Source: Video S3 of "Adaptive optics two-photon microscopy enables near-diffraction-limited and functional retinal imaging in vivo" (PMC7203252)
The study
The authors build a two-photon microscope that measures and corrects the optical aberrations of the eye, and use it to image the retina of living, anaesthetised mice through the pupil.

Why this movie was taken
It belongs to the functional imaging of retinal ganglion cells (RGCs) during visual stimulation, with full aberration correction. Wild-type (ICR) mice received an intravitreal injection of AAV9-hsyn-GCaMP6s about three weeks earlier, so labelled neurons carry a calcium sensor (shown in grey, brighter when calcium rises). Excitation is at 920 nm. In these experiments a blue LED flash of about 10 ms was given to the eye at 10 s intervals; flash times are not marked in the frames supplied. Single panel, 256 by 256 pixels, 150 frames at about 3.8 per second; the printed clock runs from 0.00 to 38.74 s. No scale bar is visible. The file's own caption is only its number, so these details come from the main text.

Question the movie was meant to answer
How does the calcium signal of each labelled cell behave over time during light stimulation, and how do the cells compare?

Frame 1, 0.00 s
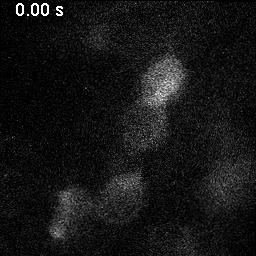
These are neurons of the living mouse inner retina, probably mostly ganglion cells, the output neurons whose axons form the optic nerve. The synapsin promoter also allows GCaMP6s expression in displaced amacrine cells, which share this layer. Photoreceptors catch light and signal through bipolar cells, while amacrine cells shape the message. When a ganglion cell depolarises and spikes, calcium enters through voltage-gated channels, binds GCaMP6s and raises its fluorescence. The sensor decays over a second or more, so it smooths spike bursts into slow transients. The 10 ms blue flashes test which cells respond and how: in other work, ON cells are excited when light increases, OFF cells when it decreases, and transient and sustained types differ in duration. The scanning infrared laser may also weakly drive photoreceptors.

At the start the cells already differ. One large soma is clearly brightest, a fainter one adjoins it, and further along lie a moderately bright rounded soma and a smaller two-lobed profile, possibly two overlapping cells or a soma with a process. A broad, diffuse cell standing apart is dim, perhaps slightly out of focus. Bright cells may hold more calcium from ongoing firing, or simply more sensor, so one frame cannot separate activity from expression. The changes in each cell will.

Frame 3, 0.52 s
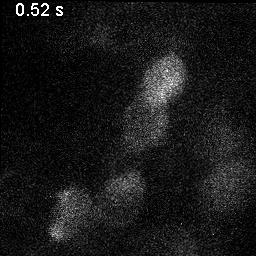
Several neurons already begin a calcium response in this first half second. The 0.26 s image exactly repeats the first one, so 0.52 s is the first fresh view. By then the fainter soma adjoining the brightest one has gained about a fifth in GCaMP6s signal, the faint tissue beside the broad, diffuse cell about half, and one flank of the two-lobed profile about 70%. A joint onset this fast fits light-driven firing that opens voltage-gated calcium channels, so a flash probably fell close to the start.

The two-lobed profile fills in because tissue along its flank brightens, while its thin bright core changes less. This suggests a responding soma lying against a stable bright process or small cell. The brightest soma and the moderately bright rounded one gain only a little, too little to call a response from two views. The cells hardly move sideways, which argues against a shift of the retina as the main cause.

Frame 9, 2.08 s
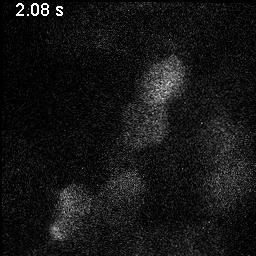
Some neurons now reach the peak of a light response while others start to lose calcium. The fainter soma adjoining the brightest one climbs to about 1.0 s, over a third above its first level, and is back near that level by 2.08 s. The tissue beside the broad, diffuse cell peaks at 0.8 to 1.0 s and declines more slowly, and the flank of the two-lobed profile loses most of its gain by 2.08 s. Calcium pumps and exchangers probably clear the calcium as firing subsides, and the sensor releases it slowly.

The brightest soma goes the other way: after its small early gain it loses about a fifth of its signal by 2.08 s. The moderately bright rounded soma and a cell at the margin also fall by about a fifth to a quarter. Light may be reducing their ongoing firing, through amacrine inhibition or loss of bipolar drive. Movement in depth is the main alternative, but it would have to raise and lower touching somata separately.

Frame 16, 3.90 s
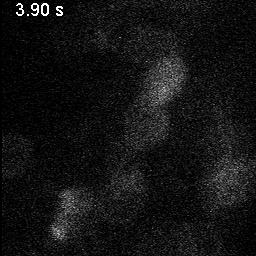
The neurons now separate into three kinds of behaviour. The fainter soma adjoining the brightest one and the tissue beside the broad, diffuse cell continue to lose GCaMP6s signal, as expected after a brief response. The brightest soma sinks to about a third below its early level by 3.6 s, and the moderately bright rounded one keeps dimming, which fits suppressed firing. A third group rises late: a soma at the margin of the field, almost invisible before, emerges from about 3.1 s, and weak profiles beyond the brightest soma gain from about 3 s.

The late cells may be delayed responders, or neurons rebounding as inhibition or photoreceptor signalling relaxes. Movement through the optical section would explain opposite changes too, but the brightest soma keeps its size and the sharpness of its edge while it fades, so loss of focus is a poor explanation for it. The broad cell, now compact and brightening, also recovers from a small dip near 2.3 s.

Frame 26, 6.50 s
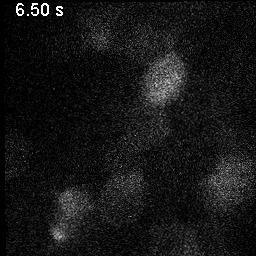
The brightest neuron reaches the bottom of its calcium decline and begins to recover. Its GCaMP6s signal stays low until about 5.2 s and then regains about a quarter by 6.50 s. The moderately bright rounded neuron is lowest near 4.9 s and also starts to refill. If a flash near the start suppressed their ongoing firing, that firing is now resuming and calcium is building up again.

The fainter soma adjoining the brightest one goes on declining smoothly, a slow tail after its early response, with no sudden loss and return. The tissue beside the broad, diffuse cell falls too. The late marginal soma peaks near 5.2 s and begins to weaken, so its rise is a slow transient, while the profiles beyond the brightest soma continue to strengthen. The two-lobed profile keeps its bright end and its flank stays low. The cells thus follow separate courses on a scale of seconds, which a single movement in depth would not easily produce.

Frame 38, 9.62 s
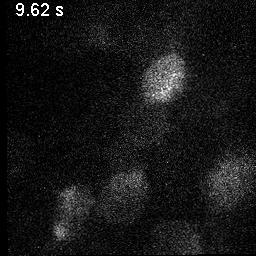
The brightest neuron refills with calcium, continuing the recovery that began near 5.2 s. Its GCaMP6s signal rises steadily through this interval and by 9.62 s matches or slightly exceeds its level at the start. The moderately bright rounded neuron and a cell at the margin climb on a similar slow course. Such gradual refilling fits a return of ongoing firing after suppression; a fresh response to light would be expected to begin abruptly. The full recovery also shows that bleaching did not cause the earlier loss.

The late responders now decline: the profile beyond the brightest neuron peaks near 7.3 s and then fades, and the marginal soma weakens too. The tissue beside the broad, diffuse cell is close to its lowest level, and the neuron adjoining the brightest one is faint and almost level. The broad cell itself gains modestly, so it does not share the fading of its extension. With its flank still low, the two-lobed profile shows its waist.

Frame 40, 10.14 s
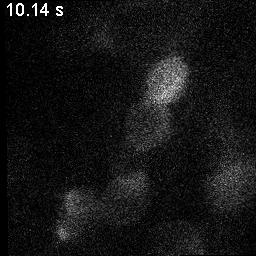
A second light response starts. The faint neuron adjoining the brightest one is near its lowest level at 9.88 s and has gained about half by 10.14 s, filling a rounded soma; the tissue beside the broad, diffuse cell rises by about three quarters from a very low level. Both also rose in the first half second of the movie, about 10 s earlier, which matches the interval between flashes. A flash has probably just driven these cells to fire and admit calcium, and breathing would be an unlikely cause of a recurrence at this interval.

The brightest soma, the broad cell, the moderately bright one and the two-lobed profile all lose 10 to 20% at once. GCaMP6s is too slow for a true calcium fall of this speed, so this shared dip probably comes from how the image at the flash was recorded or processed. The cells also shift slightly sideways together, but a shift cannot explain selective gains. The darker middle of the responding soma probably marks a nucleus that largely excludes the sensor.

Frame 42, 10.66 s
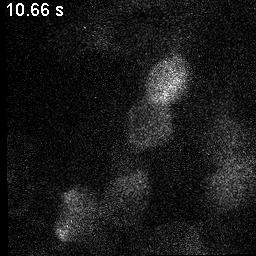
The second light response develops in at least three places. The neuron adjoining the brightest one reaches nearly twice its GCaMP6s level of 9.88 s by 10.66 s, with a rim around a darker, probably nuclear, middle. The extension beside the broad, diffuse cell becomes a distinct rounded profile at well over twice its earlier level, which supports a separate neuron there. The flank of the two-lobed profile brightens by about two thirds and fills the waist, just as it did at 0.52 s, so a third responding soma probably lies against that bright structure.

The 10.40 s image is an exact repeat of 10.14 s, so the onset is sampled only coarsely. The brightest neuron, the broad cell and the bright end of the two-lobed profile return to about their levels before the shared dip, supporting the view that the dip was not a change in calcium. None of them shows a strong response yet. Because the same three places rose together near 0.5 s, movement is now a weak explanation.

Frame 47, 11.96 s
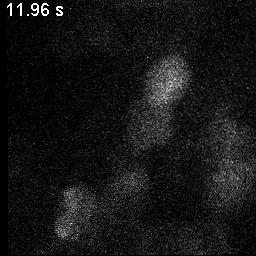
The responding neurons peak and begin to clear their calcium. The neuron adjoining the brightest one is fullest at 10.9 to 11.2 s and has lost over a third of its gain by 11.96 s; the soma flanking the two-lobed profile follows a similar course. The extension beside the broad, diffuse cell peaks at 11.18 s and keeps most of its signal, so its firing or its calcium lasts longer. A fall over about a second fits calcium clearance and slow release from GCaMP6s, and needs no loss of focus.

At the same time the brightest neuron falls by about a fifth from 10.66 s, and the moderately bright rounded neuron and a marginal cell also decline. The same cells fell after the first response. A flash therefore probably excites some neurons and suppresses others: ganglion or amacrine cells with ongoing activity may be inhibited by amacrine cells or lose bipolar drive. The broad cell's main body brightens slightly and then dims, so it too may carry a small mixed response.

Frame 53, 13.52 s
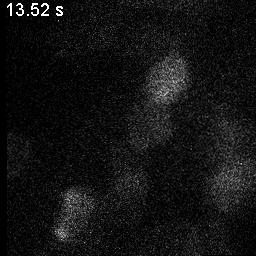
Excitation fades, suppression deepens and the late responder returns. The neuron adjoining the brightest one and the flank of the two-lobed profile have lost most of their GCaMP6s gain by 13.52 s, while the extension beside the broad, diffuse cell declines more slowly and is still about twice its level before the rise. This difference in decay supports separate neurons.

The brightest neuron has lost about a third of its signal since 10.66 s, and the moderately bright rounded neuron fades to a diffuse patch. Both fell over the same phase of the first cycle, so suppression of their ongoing firing by light is likely. The marginal soma emerges from about 12.7 s and is clearer by 13.52 s, about 10 s after its emergence near 3.1 s and again about 3 s after the fast cells rise. It may be a delayed light responder. Movement could bring a soma into view, but the brightest soma fades without changing its size or edge, so a shift in focus does not fit the whole pattern.

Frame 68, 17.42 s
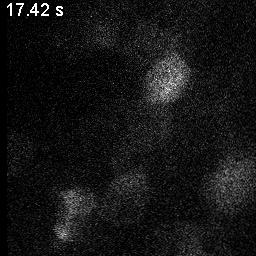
The suppressed neurons recover in turn while the late responders peak. The brightest neuron is lowest near 14 s and then refills with calcium, gaining about a third by 17.42 s; its first recovery also began some 4 to 5 s after the fast cells rose. The moderately bright rounded neuron stays low until about 16 s and is only beginning to recover, so its suppression lasts longer. Resumed ongoing firing would account for both.

The marginal soma peaks near 14.6 s and then slowly declines. The profiles beyond the brightest neuron strengthen from about 14 s, as they did after 3 s, so they too follow the 10 s cycle and may be late or rebounding cells. The neuron adjoining the brightest one sinks slowly to a low level. The extension beside the broad, diffuse cell loses signal steadily but is still above its lowest level at 17.42 s. That slow course points to prolonged firing or slow calcium clearance, and drift is not needed to explain it.

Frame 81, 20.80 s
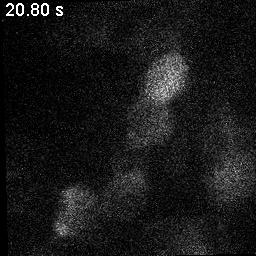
A third light response begins on schedule. The neuron adjoining the brightest one falls to its lowest level by 20.02 s, rises by about half at 20.28 s and has doubled by 20.80 s, 10 s after its previous rise and 20 s after the first. The extension beside the broad, diffuse cell climbs from a very low level in the same images, so its onset is not detectably slower. The flank of the two-lobed profile also brightens by 20.80 s, filling the waist again. Light probably drives all three to fire and let calcium in.

Before this rise the brightest neuron completes its recovery by about 19.5 s, to the level it held before the previous flash, and the moderately bright rounded one and a marginal cell have refilled as well. The broad, two-lobed and brightest profiles dip together at 20.28 s, as at 10.14 s, and mostly return by 20.80 s. This repeated dip probably belongs to the image taken at the flash, which is again duplicated at 20.54 s.

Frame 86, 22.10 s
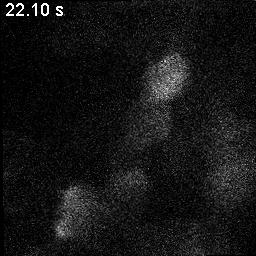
The excited neurons pass their peak while the suppressed ones begin to fall. The neuron adjoining the brightest one holds its GCaMP6s signal to about 21.3 s and has lost nearly half its gain by 22.10 s. The flank of the two-lobed profile stays bright to about 21.6 s, and the extension beside the broad, diffuse cell is fullest near 21.3 s and falls least. As firing subsides, pumps and exchangers probably clear the calcium, and the extension's neuron either keeps firing longer or clears its calcium more slowly.

The brightest soma loses about 16% between 21.06 and 22.10 s, and the moderately bright rounded soma about a fifth. Both fell at the same delay in the two earlier cycles, which makes suppression by light more likely than drift. The broad cell's main body also dims after a small gain, and the profiles beyond the brightest neuron fade. Several cells therefore reach low calcium about 2 to 4 s after the flash, each by its own amount.

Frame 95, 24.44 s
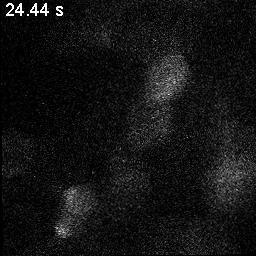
Suppression reaches its low point as the late responder returns. The brightest neuron falls to about three fifths of the GCaMP6s level it had before the flash, and the moderately bright rounded neuron fades to a diffuse patch, both for the third time. The marginal soma reappears from about 23 s and is clear by 24.44 s, again about 3 s after the fast cells rise. It may be released from inhibition or receive a delayed excitatory signal; the profiles beyond the brightest neuron begin to gain as well.

The neuron adjoining the brightest one falls to about 23.1 s and then levels off, even regaining a little by 24 s. The extension beside the broad, diffuse cell declines slowly and is still about twice its lowest level, despite looking faint beside the brightening main body. The flank of the two-lobed profile has dimmed, which brings back its waist. A single movement in depth would not readily give these separate delays, and the brightest soma keeps its outline as it dims.

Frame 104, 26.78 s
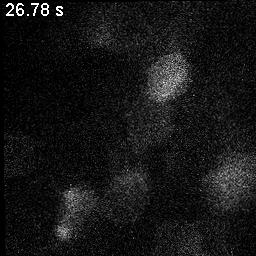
The suppressed neurons regain calcium while the excited ones finish their decline. The brightest soma is lowest near 24.7 s and has gained about a third by 26.78 s. The moderately bright rounded soma begins a little later and fills in by 26.5 s. Both also recovered at this phase of the two earlier cycles, as would be expected if firing resumes after light-driven inhibition or after bipolar drive returns.

The neuron adjoining the brightest one holds its low plateau to about 25.5 s and then declines a little, still slightly above its lowest level. The extension beside the broad, diffuse cell continues its slow fall, having lost most of its gain by 26.78 s. A tail this long after a brief flash suggests that firing or raised calcium outlasts the stimulus. The broad cell's main body brightens by about a quarter, and the profiles beyond the brightest soma reach a late peak, so these cells are rebounding or responding with delay. The marginal soma passes its peak near 25.7 s and weakens.

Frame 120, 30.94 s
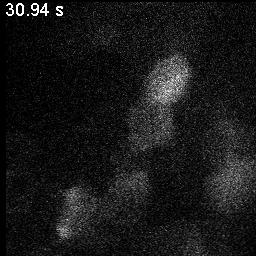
A fourth light response arrives on the 10 s cycle. The neuron adjoining the brightest one is at its lowest near 30.16 s, is partly filled at 30.42 s and has doubled its GCaMP6s signal by 30.94 s, brightest along its rim and dimmer in the probably nuclear middle. The extension beside the broad, diffuse cell rises in the same images to more than twice its level, and the flank of the two-lobed profile begins to brighten too. Light probably makes these cells fire, opening voltage-gated calcium channels. A 10 ms flash cannot tell an ON cell from an ON-OFF one.

Before the rise the brightest neuron refills completely, to almost the same level as before the two previous flashes, and the moderately bright rounded neuron recovers too. Such repeatable refilling argues against bleaching or progressive drift. The marginal soma and the profiles beyond the brightest neuron fade as they did late in each earlier cycle. The shared dip at 30.42 s, partly reversed by 30.94 s, probably comes again from the image at the flash.

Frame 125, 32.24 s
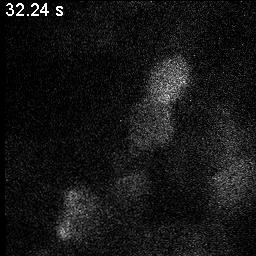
The fast responders peak and the suppressed neurons start to fall, as in each earlier cycle. The neuron adjoining the brightest one is fullest at 31.2 to 31.7 s and has lost about a third of its GCaMP6s gain by 32.24 s, while its edge stays clear, which fits calcium clearance better than loss of focus. The flank of the two-lobed profile peaks at 31.20 s, so that profile broadens because a neighbouring soma responds, and then it declines. The extension beside the broad, diffuse cell keeps most of its signal.

The brightest neuron loses about a sixth of its signal over this second and the moderately bright rounded one about a quarter. Both were expected to dim if light suppresses them, so the prediction is met. In other work, some mouse ganglion cells lower their firing when light rises because amacrine inhibition outweighs excitation [PMC6119723]. Loss of drive to OFF cells is another route. The broad cell's main body dims too, after a small gain.

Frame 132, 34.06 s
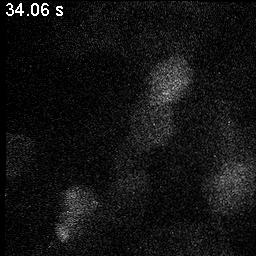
Excitation declines, suppression deepens and the late neuron rises for the fourth time. The neuron adjoining the brightest one loses much of its GCaMP6s gain and is a dim but recognisable soma by 34.06 s. The extension beside the broad, diffuse cell falls more slowly and still holds about half its gain, while the main body looks rounder and brighter beside it. The flank of the two-lobed profile is back to its low level, so the waist returns because that neuron has cleared its calcium.

The marginal soma appears near 33.3 s and is clear by 34.06 s, about 3 s after the fast cells rise. In other work, ON delayed ganglion cells resume firing about 0.5 s after light onset [PMC6119723], so this slower rise probably needs something more, such as slow recovery of photoreceptors or long-lasting inhibition. The moderately bright rounded neuron again fades to a diffuse patch. The brightest neuron falls to about two thirds of its level before the flash, a large and repeated loss that fits suppression.

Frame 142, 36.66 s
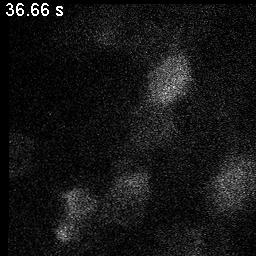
The suppressed neurons recover while the responders finish their decline. The moderately bright rounded neuron is a diffuse patch at 34.6 s, begins to regain GCaMP6s signal around 35.4 s and is a clear soma by 36.1 to 36.7 s. The brightest neuron reaches its low point near 34.8 s and gains about a quarter by 36.66 s. Their repeated fall and return on the flash cycle fits light-driven suppression, with calcium rising again as ongoing firing resumes.

The neuron adjoining the brightest one sinks slowly, a tail above its lowest level. The extension beside the broad, diffuse cell is still raised at 34.3 s and falls steadily through the interval, so its calcium outlasts that of the other fast responders. The marginal soma is brightest near 36.1 s and then weakens, and the profiles beyond the brightest neuron strengthen, as they did at this phase before. With its flank low, the two-lobed profile shows a clear waist.

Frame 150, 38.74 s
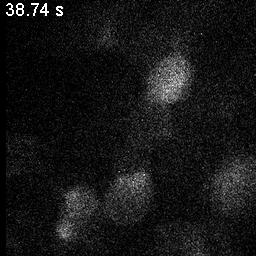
The moderately bright rounded neuron keeps refilling as the flash cycle nears its end. Its GCaMP6s signal builds further after 37.7 s and by 38.74 s is higher than at any earlier time, filling a whole rounded soma with one brighter side. The brightest neuron also gains, and is close to the level it held at this phase before. If light suppresses these cells, firing is probably returning to its resting rate and reloading them with calcium. The extra gain of the first cell may be spontaneous firing or a small change in focus, since the broad cell's main body dims a little meanwhile.

The neuron adjoining the brightest one and the extension beside the broad, diffuse cell return to low levels, completing their fourth rise and fall. Their abrupt rises at the start and near 10, 20 and 30 s are the strongest evidence for a flash-driven response. The flank of the two-lobed profile stays low. The movie ends before the next rise, expected near 40.6 s, can be tested.

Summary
Photoreceptors pass light signals through bipolar cells to ganglion cells, with amacrine cells adding inhibition. When a labelled neuron fires, calcium enters and GCaMP6s brightens, then fades as calcium is cleared. Nearly all the labelled neurons here, probably ganglion cells with some displaced amacrine cells, follow one 10.14 s cycle with four starts, at 0, 10.14, 20.28 and 30.42 s. They differ in sign and timing. The neuron adjoining the brightest one, the extension beside the broad, diffuse cell and a soma flanking the two-lobed profile rise within about 0.5 s and peak near 1 s. The brightest neuron and the moderately bright rounded one do the reverse: they lose a third or more of their signal by about 4 to 5 s and then refill before the next flash. A marginal soma and the profiles beyond the brightest neuron gain late, from about 3 s. The broad cell's main body shows a small gain, a dip near 2.5 s and a recovery. The brightest soma keeps its size and edge as it dims, so focus changes are a minor factor.

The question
The movie answers it well for these cells. Fast responders: the adjoining neuron about doubles, the extension rises to nearly three times its level, and the flank gains about 70%. After the peak the adjoining neuron takes about 1 s to lose half its gain and has a slow tail; the extension takes about 3 s. Suppressed cells: the brightest neuron falls from about 125 to 79 display units in each later cycle (37%), and the moderately bright one by about 40%. Late responders: the marginal soma is half-way up 3.1 to 3.4 s after each start and peaks at 4 to 5.5 s. The time courses repeat closely, with a mean correlation between cycles of 0.97 for the brightest neuron and 0.95 for the adjoining one. Bleaching is negligible. Flash times are inferred: an image is duplicated at every start, probably where the flash disturbed recording, and another recording from the study (Video S2) has the same spacing. Exact latency and cell type remain unknown.

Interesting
1. The brightest neuron, with much signal at rest, is strongly suppressed for several seconds by a flash of about 10 ms. It may be a suppressed-by-contrast cell, in which amacrine inhibition cuts ongoing firing [PMC6119723], or an OFF cell losing bipolar drive. I am confident of the fall in signal, and moderately confident that it reports suppressed firing. Light steps, with GABA and glycine receptor blockers, would separate the two.

2. The marginal soma rises about 3 s after the fast cells. Known ON delayed cells resume firing after about 0.5 s [PMC6119723], so this is probably something slower: release from long inhibition, or an OFF response as photoreceptors recover from a bright flash. Confidence in the timing is high, in the cause low. If recovery of photoreceptors sets the delay, dimmer flashes should shorten it.

3. Two fast responders decay differently. In mouse cortex, AAV-delivered GCaMP6s has a mean half-decay of about 0.5 to 1.8 s [PMC4177405], which can cover the adjoining neuron's first fall of about 1 s. The extension's 3 s suggests firing or calcium that outlasts the flash. A faster sensor or spike recording would tell these apart.

